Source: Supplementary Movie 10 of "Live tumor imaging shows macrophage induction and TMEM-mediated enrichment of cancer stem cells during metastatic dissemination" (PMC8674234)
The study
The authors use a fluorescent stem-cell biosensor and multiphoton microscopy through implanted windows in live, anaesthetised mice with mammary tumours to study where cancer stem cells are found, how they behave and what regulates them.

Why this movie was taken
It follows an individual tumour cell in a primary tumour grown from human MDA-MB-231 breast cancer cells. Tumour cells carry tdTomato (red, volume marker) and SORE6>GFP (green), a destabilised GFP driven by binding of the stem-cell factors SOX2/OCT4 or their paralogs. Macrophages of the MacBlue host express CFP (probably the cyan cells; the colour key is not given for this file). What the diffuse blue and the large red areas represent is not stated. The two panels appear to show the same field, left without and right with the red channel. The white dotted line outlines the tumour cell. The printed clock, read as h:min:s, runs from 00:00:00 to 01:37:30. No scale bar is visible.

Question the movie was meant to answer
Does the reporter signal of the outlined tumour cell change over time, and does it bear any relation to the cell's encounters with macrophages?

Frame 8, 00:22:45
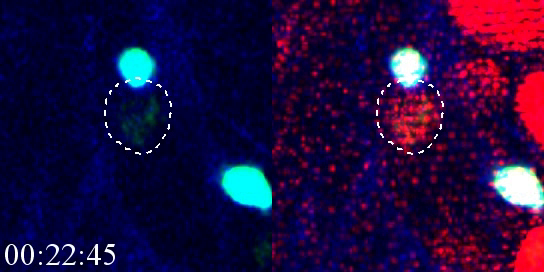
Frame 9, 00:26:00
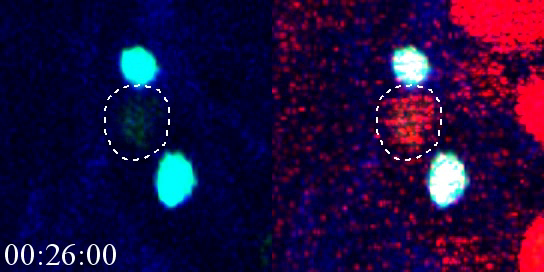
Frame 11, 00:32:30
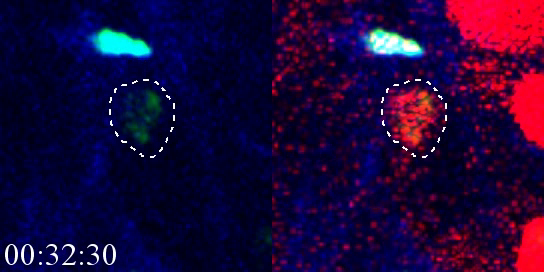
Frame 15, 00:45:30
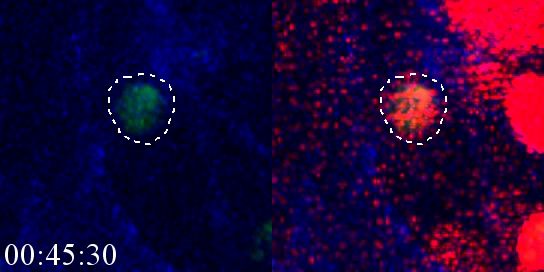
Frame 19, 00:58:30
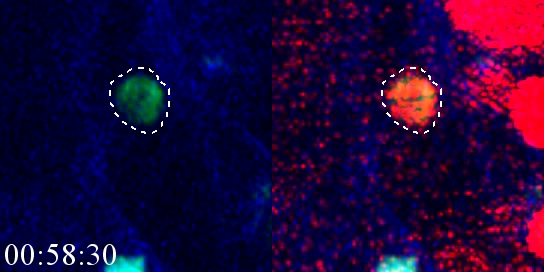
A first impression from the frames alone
SORE6 gain begins during macrophage proximity but mostly builds after macrophages have gone. Seen: SORE6>GFP first rises slightly at 00:22:45 with the resident macrophage at the cell edge. It is patchy at 00:29:15-00:32:30, eases at 00:35:45, then climbs for tens of minutes with no bright macrophage beside the cell. Known: transcription, translation and fluorophore maturation delay a reporter, and a destabilised GFP needs continuing synthesis to stay up. Inference: a brief contact may set a state that outlasts it, as a latch rather than a dose-following response. The early bump, dip and climb could be a failed first pulse followed by commitment. Alternatives are a trigger before the movie or spontaneous activation.

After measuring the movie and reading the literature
Stem-cell signal keeps rising after one macrophage leaves
In the one tumour cell filmed, the stem-cell reporter gains most of its brightness after the macrophage beside it leaves, but the apparent dip falls in both colours and looks like an imaging effect, and other depth planes show another macrophage coming close again during the rise.

This is one cell. What a latch would need, namely many cells aligned to the end of contact, uncontacted neighbours, a recorded first contact and a Notch or macrophage block, cannot be tested here. Two tests that could be run went against the reading.

The reader saw a reporter flicker on beside a macrophage, dip, then climb once macrophages had gone, and suggested a latch.

The core timing is real in this cell. GFP leaves its early range at 22:45 with a macrophage at the cell edge. Movie 11 is the same recording in five planes, so I summed depth: GFP and GFP/tdTomato stay above baseline from 22:45, and when that macrophage leaves at about 32 min only a tenth of the final GFP gain has appeared. The ratio rises about sevenfold, so focus alone is unlikely.

First test: the dip at 35:45. Raw GFP falls in three of four measurements, but tdTomato falls with it and the ratio is flat (0.173 to 0.170 in Movie 10; 0.155 to 0.156 in Movie 11). A failed first pulse is not supported.

Second test: absence of macrophages. Movie 11 shows a macrophage 10 um above the reference plane, not visible in Movie 10, near the outline in xy at 42-49 min and overlapping it at 75-85 min. With 5 um steps, contact is neither proven nor excluded. GFP still rises in the cleaner interval, 52-68 min.

Several measurements blur the curve. The red volume marker itself rises 3- to 6.6-fold with no usable neighbour control, the outline shrinks, the cell shifts deeper, and between 1:11:30 and 1:14:45 both colours jump too abruptly for new gene expression. The macrophage is already at the cell in frame 1, and faint GFP is already present.

The best explanation is ordinary: a contact-related or earlier trigger followed by reporter delays, with a GFP half-life the authors give as 1-2 h. Cause and mechanism are inferred, not seen. A latch predicts the same curve here.

The paper prints this cell in Fig. 4a, including stills with no adjacent macrophage, and plots the delayed rise in Fig. 4b and S6c. It does not align to contact end in the passages read. Related work shows contact-induced MENA transcription within an hour and prolonged NF-kB after a 10-min TNF pulse with Jagged1. Movie 12 cannot test departure because a macrophage stays near.

What is left is a caution: judge 'macrophage absent' from the full stack, not from Movie 10.

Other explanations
Not mutually exclusive.
1. Repeated macrophage approaches add to it (about 35%). For: 2 approaches above the cell in Movie 11; larger gains near both. Against: a gain within one 3.25-min interval is too fast for new transcription; CFP haze adds to 'GFP' at Z=+5/+10 in frames 14 and 24; GFP also rises between approaches; contact unproven.
2. Latch or commitment after brief contact (about 8%, not distinguishable). For: synthesis proxy rises well after departure for both assumed half-lives. Against: uncalibrated display scale, later approaches, and mRNA persistence predicts the same curve.
3. Failed first pulse then commitment (under 3%). Against: flat ratio, tdTomato drops in the same frame. For: raw GFP does drop in 3 of 4 measurements.
4. Purely optical, depth or compaction artefact (about 7%). For: tdTomato rises 3- to 6.6-fold, area shrinks, cell shifts in z, no usable neighbour control. Against: GFP rises about 7 times more than tdTomato; collagen SHG background roughly constant.
5. Trigger before the movie, or spontaneous activation (about 20%). For: macrophage already at the outline at frame 1; faint GFP at frame 1; paper reports spontaneous conversion in vitro (Fig. 4f). Against: the paper's single uncontacted example does not rise (Fig. 4a, lower row).

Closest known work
Nearest: PMC8674234 (source; opened). Same cell, same delayed rise, and a population curve. Left as new: only the alignment to macrophage departure in this one cell, and the note that Movie 10 does not show a macrophage visible in Movie 11.
PMC10080980 (opened, passages): 10-min TNF pulse plus Jagged1 keeps p65 nuclear for 4 h in MDA-MB-231. Differs: Jagged1 stays present; readout is NF-kB/MenaINV, not SORE6.
PMC5129016 (opened, passages): within 1 h of co-culture, over 45% of macrophage-touching tumour cells transcribe MENA against about 10% of untouched ones. Differs: MENA, no departure analysis.
PMC8811052 (not opened; abstract opening in search): macrophages programme invasion and dormancy in disseminating cells; no such kinetics seen there.

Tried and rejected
- Dip as biology: rejected; both channels fall and the ratio is flat, although raw GFP does fall in 3 of 4 measurements.
- Macrophage under the cell at Z=-10 late on: rejected, the blue is a collagen fibre.
- GFP step at frame 14 caused by the second macrophage: weakened; without the Z=+5/+10 planes with CFP haze the rise through frames 13-17 is smoother.
- Dim red neighbours as tdTomato control: failed, too noisy and contaminated (values from -59 to 199 and -12 to 75). No neighbour control therefore exists for the tdTomato rise.
- Exact projection used for Movie 10: not identified.
- Movie 12 as a departure test: macrophage stays near, outline area and GFP fluctuate together, red partly saturates.
- Six literature searches, titles and abstracts only: no precedent found for SORE6 after contact end.

